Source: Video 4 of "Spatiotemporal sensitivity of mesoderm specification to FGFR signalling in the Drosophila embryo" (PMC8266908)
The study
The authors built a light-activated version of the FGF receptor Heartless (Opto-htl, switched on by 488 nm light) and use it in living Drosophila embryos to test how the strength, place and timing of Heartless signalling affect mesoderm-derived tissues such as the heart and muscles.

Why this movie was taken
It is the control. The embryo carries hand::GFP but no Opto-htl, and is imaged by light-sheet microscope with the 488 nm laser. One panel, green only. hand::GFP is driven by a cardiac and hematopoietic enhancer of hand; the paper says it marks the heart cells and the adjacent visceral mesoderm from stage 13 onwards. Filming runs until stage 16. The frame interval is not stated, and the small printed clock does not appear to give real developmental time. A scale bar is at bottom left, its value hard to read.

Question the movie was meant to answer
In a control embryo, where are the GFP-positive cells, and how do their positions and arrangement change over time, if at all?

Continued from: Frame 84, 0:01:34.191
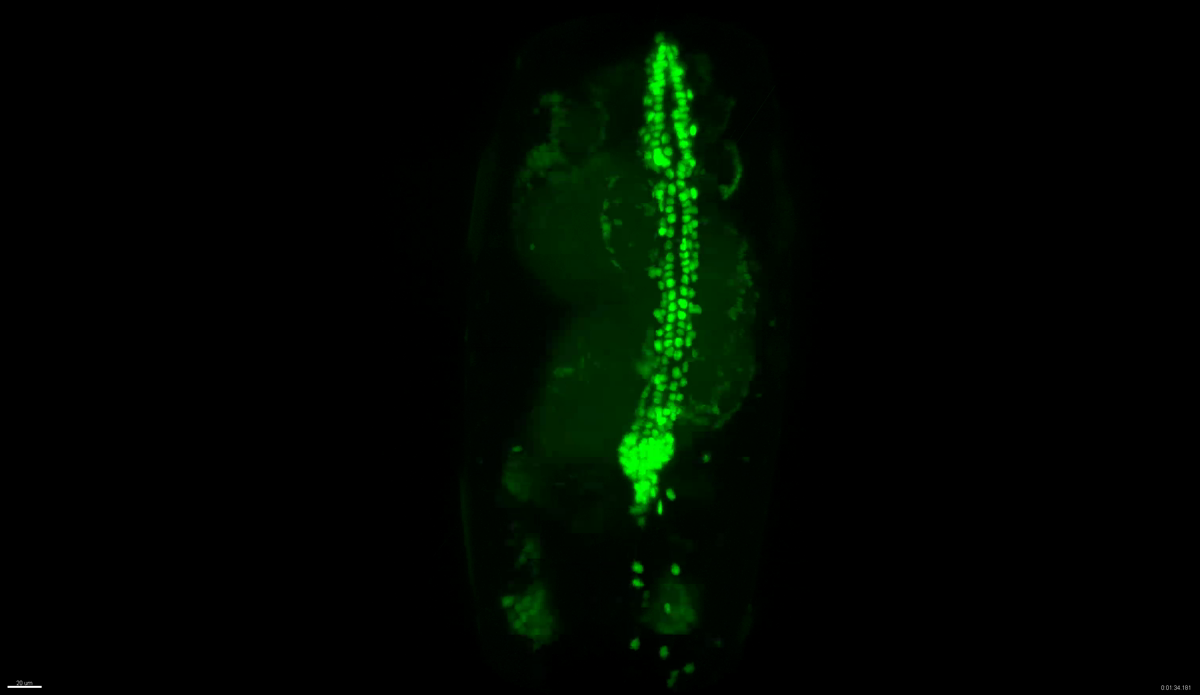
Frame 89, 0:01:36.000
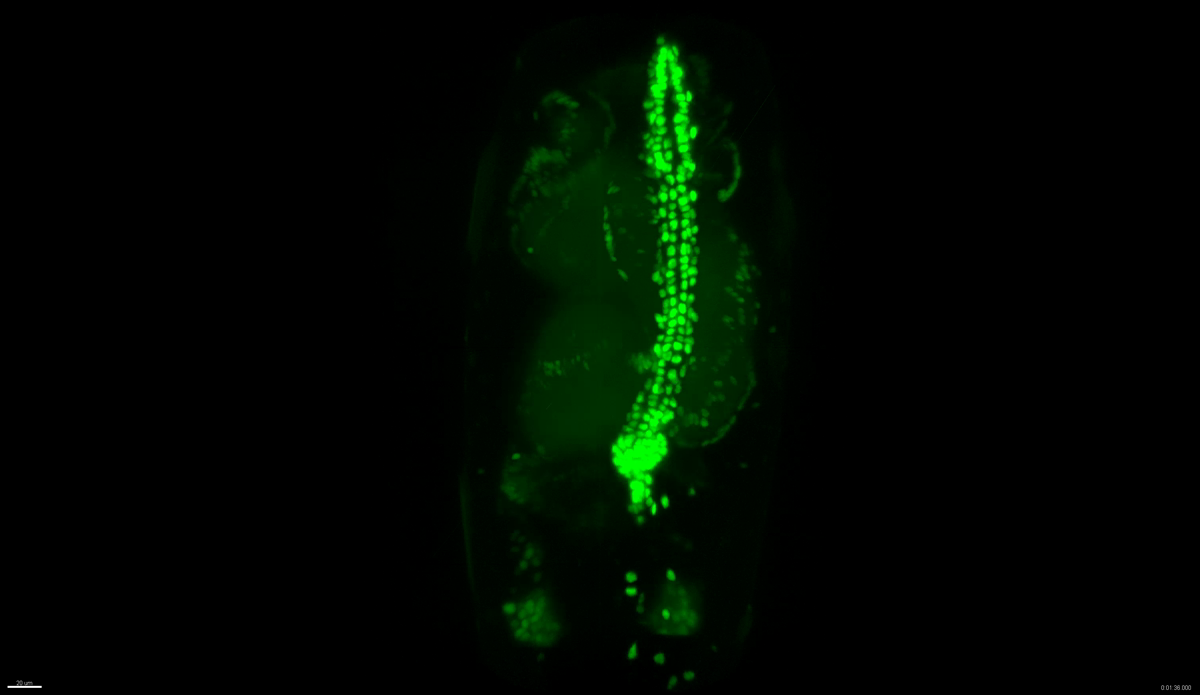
The heart is tightening its paired files, and its bend deepens as the midgut continues to remodel. The probable cardioblasts close up by about another quarter just behind the front opening, leaving only a thin dark line between left and right. The opening itself persists, so alignment is nearly but not fully complete. The thick cluster beside its rear end keeps its shape and place, as expected if it is coalesced lymph gland precursors, though its identity remains a guess.

Under the vessel, the bulging midgut lobe extends farther back, and hand::GFP-positive probable visceral muscle traces its rounded rear edge. On the other flank the posterior lobe swells outward and forward, so the wedge-shaped cleft ahead of it becomes shallower and closes toward a narrow slit. At the front, the upper GFP-positive band curls over the small round lobe, supporting muscle wrapping a gut compartment there, perhaps the proventriculus or a gastric caecum.

The posterior bulb moves slightly away from the bulging lobe, but scattered cells behind it shift the same way. Gut pushing alone may therefore not explain the bend; wider movement of dorsal tissue probably contributes.

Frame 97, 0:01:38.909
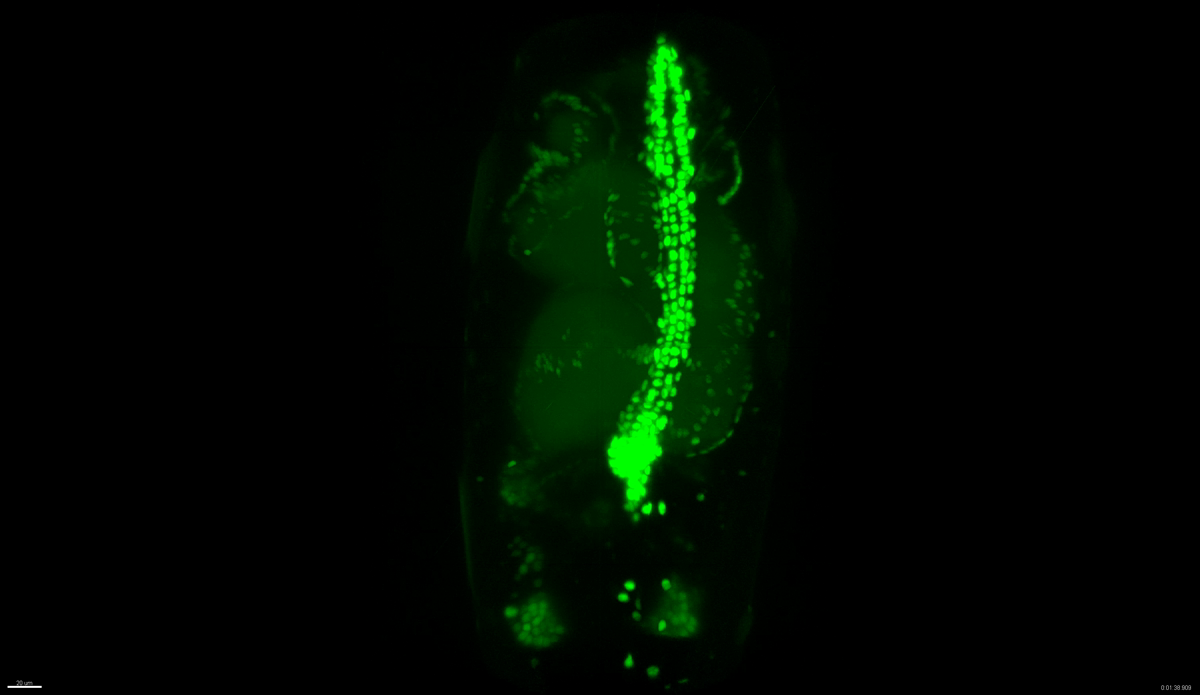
The heart is now mostly holding its arrangement. The paired cardioblast files keep their order, the front opening narrows slightly and remains the last visible gap between left and right, and the posterior bulb, the presumed heart proper, shifts a little farther to the side while keeping its size. The bulb looks more solid, but the whole image brightens by about a third, including the embryo's unlabelled edge. Saturation therefore hides its cells, and neither closer packing nor rising hand::GFP can be inferred.

The midgut keeps remodelling under this nearly steady vessel. The posterior lobe on the flank opposite the main bulge rounds out and swells farther, and the cleft ahead of it becomes shallower still. Constriction there is therefore not visibly deepening; the growing lobe is filling the space. At the front of the gut, the GFP-positive chain continues to curl over the small round lobe, so the compartment there is still taking shape.

The scattered cells behind the heart drift backward by about a cell length while the bulb's tail does not follow, although they share its slight sideways shift. They are probably carried by surrounding dorsal tissue and are not part of the vessel.

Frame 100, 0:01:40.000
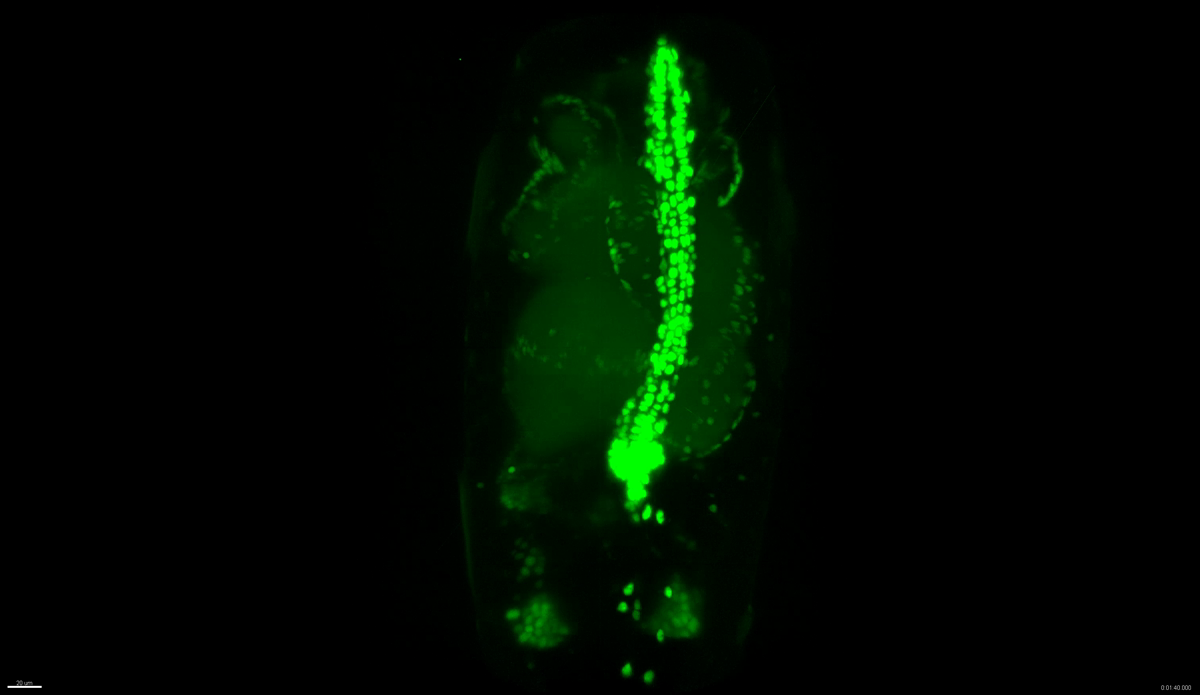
The heart has largely reached its paired arrangement and now holds it, while the midgut keeps moving underneath. The probable cardioblast files keep their order and bend, the narrow front opening persists, and the posterior bulb changes little. The paired rows therefore align in this control despite 488 nm exposure, although hand::GFP cannot show whether the tube has sealed or begun to beat.

Under this steady vessel, the posterior midgut lobe opposite the main bulge continues to swell outward and forward, and the cleft ahead of it, already filling, becomes a shallow notch. The lobe may be pushed by the coiling gut or its muscle may have relaxed; the movie reports neither force. Probable visceral-muscle nuclei across that lobe spread from a patch into a loose transverse band reaching the heart, perhaps marking a new fold. The chain at the gut's front curls a little farther around the small round lobe, continuing one steady change and giving no sign of reversal.

The scattered cells behind the heart drift slightly farther backward, still independently of the vessel.

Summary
Two rows of heart-forming cells begin on opposite flanks and come together at the dorsal midline. In other embryos cardioblasts migrate independently of the epidermal edge [PMC11698496]; here the epidermis is unlabelled, so how much it helps is unknown. Times are from the printed clock, not developmental time; its steps per frame shorten late, so late events look slower than they are. At 0:00:00 no rows are distinguishable beside the yolk. By 0:00:20 hand::GFP appears in cells already in place along both flanks. By 0:00:39 the ends curve inward, and by 0:00:52 single-cell files of probable cardioblasts are leaving the visceral mesoderm behind. The tips meet by about 0:01:08. Posterior files lie side by side by 0:01:19, and files are paired along nearly the whole embryo by 0:01:30, with probable pericardial cells alongside. The posterior bulb, the presumed heart proper, is compact by 0:01:26 and keeps its size afterwards; its late brightening accompanies brightening of the whole image. From about 0:01:21 the midgut beneath divides into lobes lined by probable visceral muscle. After about 0:01:34 the posterior lobe swells steadily into the cleft ahead of it. By 0:01:40 the vessel is slightly bent but stable, with a narrow anterior gap.

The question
The movie answers the position part clearly and the cell-identity part partly. hand::GFP cells first line both flanks (0:00:20), then outline an eye-shaped opening (0:00:52), a narrow slit (0:01:19) and finally a paired midline vessel with a posterior bulb (0:01:34–0:01:40). The files keep their order throughout. A dimmer population, probably visceral mesoderm, stays lateral and comes to outline the gut lobes. This embryo's heart rows therefore align despite 488 nm exposure. One marker cannot firmly separate cardioblasts, pericardial cells and lymph gland precursors, or show a lumen or beating. One embryo, without an unexposed comparison, cannot exclude subtle light effects.

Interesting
1. The heart rows close mainly sideways, with posterior pairing ahead and the anterior gap persisting (0:01:08–0:01:40). Regional differences in cardioblast migration or adhesion, or in epidermal closure, could explain this. The pattern is clear, the cause a guess. Imaging hand::GFP with labelled epidermal cadherin and cardioblast membranes, in several embryos, would test it.

2. The vessel bends as the midgut lobes become staggered (0:01:26–0:01:40), so gut shape may influence heart shape. I am moderately sure of the association but not of the cause, because dorsal tissue also shifts. Blocking contraction of visceral muscle alone, for example through its myosin light chain kinase, which midgut folding uses [PMC9275821], and measuring heart curvature would test it. Hox mutants would be less clean, because Hox genes also shape the heart [PMC5825839].

3. Two lateral GFP-positive clusters near the posterior end, hazy at 0:01:19, resolve into rounded cells by 0:01:30, with scattered bright cells between them. In the companion lateral view of a hand::GFP embryo, a similar rosette-like cluster lies behind the midgut and well ventral to the heart. They could be hindgut-associated, another hand-expressing lineage, or ectopic enhancer activity. Their presence is clear, their identity unknown. Co-staining for Hand protein and for muscle, nephrocyte and gonad markers, plus backward tracking, would identify them.

